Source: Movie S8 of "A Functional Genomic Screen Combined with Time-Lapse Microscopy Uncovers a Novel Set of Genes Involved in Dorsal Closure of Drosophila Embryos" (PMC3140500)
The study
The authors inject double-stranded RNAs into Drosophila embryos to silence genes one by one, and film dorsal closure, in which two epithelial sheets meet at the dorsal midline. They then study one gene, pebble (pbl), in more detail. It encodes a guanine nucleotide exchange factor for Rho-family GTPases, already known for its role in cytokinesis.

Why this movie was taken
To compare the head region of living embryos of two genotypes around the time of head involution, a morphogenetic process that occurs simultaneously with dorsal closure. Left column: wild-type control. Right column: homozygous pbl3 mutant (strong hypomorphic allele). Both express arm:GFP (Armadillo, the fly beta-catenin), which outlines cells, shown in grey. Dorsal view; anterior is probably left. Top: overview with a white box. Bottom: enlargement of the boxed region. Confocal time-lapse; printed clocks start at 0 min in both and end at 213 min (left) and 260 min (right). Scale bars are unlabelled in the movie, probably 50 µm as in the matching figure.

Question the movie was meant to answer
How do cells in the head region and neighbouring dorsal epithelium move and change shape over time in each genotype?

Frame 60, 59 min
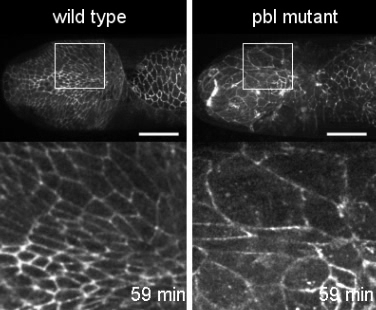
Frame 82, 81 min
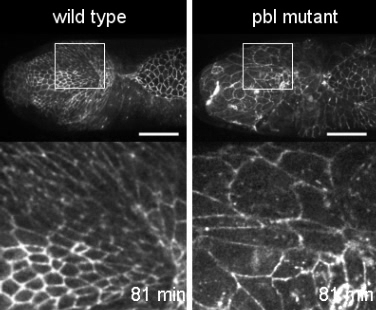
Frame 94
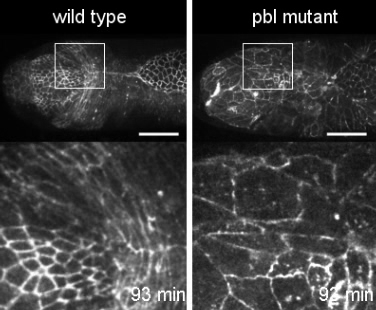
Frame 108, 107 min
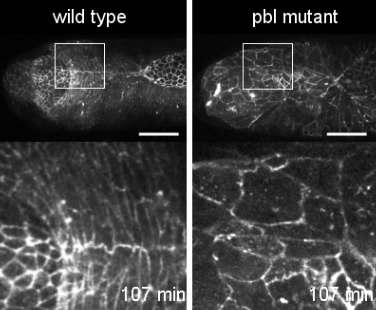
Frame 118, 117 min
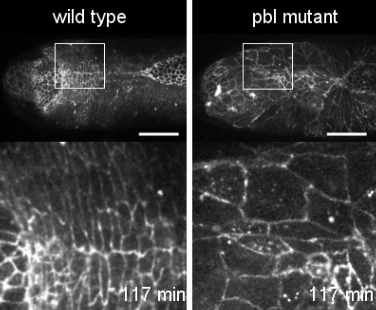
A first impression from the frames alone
A long-lived Armadillo body seems to leave a giant-cell vertex and persist away from any border. Frames: an intense spot marks the giant cell's posterior corner from 0 to about 66 min. By 74 min a compact round spot lies clear of the junctions, and at 92-96 and 117-126 min it sits in a dark area well away from visible borders. It stays traceable until about 157 min, becoming elongated. Inference: a loaded multicellular vertex may shed or internalise a large junctional aggregate that is not quickly degraded. Alternatives are an apoptotic fragment, a very small cell squeezed out at the vertex, or a junction dipping below the focal plane. The notes treat the spot only as a corner.

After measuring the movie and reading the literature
Junction clumps leave cell borders and persist
In one fly embryo with faulty cell division, two bright clumps of the junction protein Armadillo each moved off a cell corner or border, stayed clear of visible borders for about an hour or more, and ended beside a border again.

The first reader saw a bright Armadillo spot leave a giant-cell corner in a pbl mutant head and stay inside a dark cell. The pixels bear this out. Followed frame by frame, one object runs from the vertex at 0 min to about 160 min, without a handover near 70 min. Release is gradual: from about frame 49 the spot hangs below the corner. It is clear of detected borders, typically 13-22 px (roughly 4-8 um on my scale estimate), from about 70 to 150 min, then elongates and lies beside a border.

A thread back to the vertex appears in averaged frames, but controls support it only at 67-70 and weakly at 81-87; the line seen at the end does not beat controls. So the tether is brief evidence, and rejoining rests on position and appearance.

The spot moves with the tissue. Its brightness is similar before and after release, apart from a halving at 80-87, though many frames are saturated.

A second bead sits on a border at frames 99-110, steps off at 112-116, stays inside the cell to about frame 200 and ends beside a border. Thus 2 of 2 long-lived free bodies in this panel began on a border. In the wild-type panel 0 of 3 was seen to do so, but two entered already bright, so their origin is unknown, and free tracks are no rarer there. Nothing here shows the behaviour is specific to pbl. Movies S5 and S6 gave no further case.

The simplest reading is that junctional material leaves a border as a clump and survives. Cause, depth and identity are untested: a vesicle, a surface spot junction or a piece on an unseen thread all fit. The main rival is a tiny cell apex, suggested by brief satellite dots. A hidden border is less likely once surrounding borders are sharp (106-140). Apoptotic debris is disfavoured because Arm is lost in dying fly embryo cells.

The source paper describes large cells, uncoordinated contraction and rips but not these bodies; Figure 11F shows the vertex spot unmarked. Persistence is not surprising: in wild-type dorsal closure, DE-cadherin antibody remains in large vesicles after an hour, and junction removal is documented in amnioserosa. What I did not find in print is single bodies followed from border to release to later border contact. Interest is modest: two bodies, one embryo, no depth information.

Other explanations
1) Tiny cell apex: the shrunken apical ring of a small cell first at the vertex, later surrounded by one large cell (about 22%). For: satellites at 106-109 and 115-117; return to a border. Against: no lumen is resolved; the second body starts as a bead on a two-cell border.
2) Border below the focal plane (about 12%). For: the right-hand border is faint in frames 70-98 and brightness halves at 80-87. Against: from 106 to 140 surrounding borders are sharp and the spot lies inside them.
3) Apoptotic fragment or debris in a phagocyte (about 7%). Against: full-length Arm falls early in fly embryo apoptosis and is near undetectable late (PMC2657781); no blebbing or migration seen. Arm:GFP might behave differently.
4) Dirt (<2%): moves with tissue, unlike the stationary wild-type spot.
5) Two objects before and after 70 min (<3%): frame-by-frame tracking shows no break.

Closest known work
Nearest opened: PMC3208594 (passages). In wild-type dorsal closure, antibody-labelled DE-cadherin is endocytosed and still present in large cytoplasmic vesicles of amnioserosa and DME cells after 1 h chase. Same: long-lived internal junction protein, same stage. Differs: pulse-chased population, no single body followed off a border. What is left as new: following single micron-sized bodies (two) from border to release to later border contact.
PMC3817131 (passages): local Arm-GFP/DE-cad removal from elongating amnioserosa contacts, clathrin implicated; no large persistent body in passages read.
PMC6291457 (opening section): Rab5-dependent removal of excess junction length in dorsal closure; bulk length, not bodies.
PMC3946293 (passages): actomyosin-driven trans-endocytosis of VE-cadherin into a neighbour; endothelial cells.
PMC2657781 (passages): Arm cleaved and lost in apoptosis.
PMC13199287 (abstract only): E-cadherin apical spot junctions in ovary follicle cells. PMC5711895 (abstract only): fragmented junctions in pupal wing without crumbs.

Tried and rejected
A thread lasting from 60 to 92 min, claimed in my first draft from scores without controls, is withdrawn: displaced controls support only 67-70 and weakly 81-87. A return line at 152-167 does not beat controls. Backward track from frame 94 jumped to a border bead; replaced. Codec rhythm: modest 12-frame cycle in the static wild-type spot (133-171), no matching cycle in the mutant spot. Dips as panel dimming: r=0.08. Counts of free tracks do not separate genotypes: >=40 free frames, 2 mutant and 2 wild type; >=20, 3 and 4. A possible third mutant body near (230,240), frames 108-123, was not tracked and is not counted.

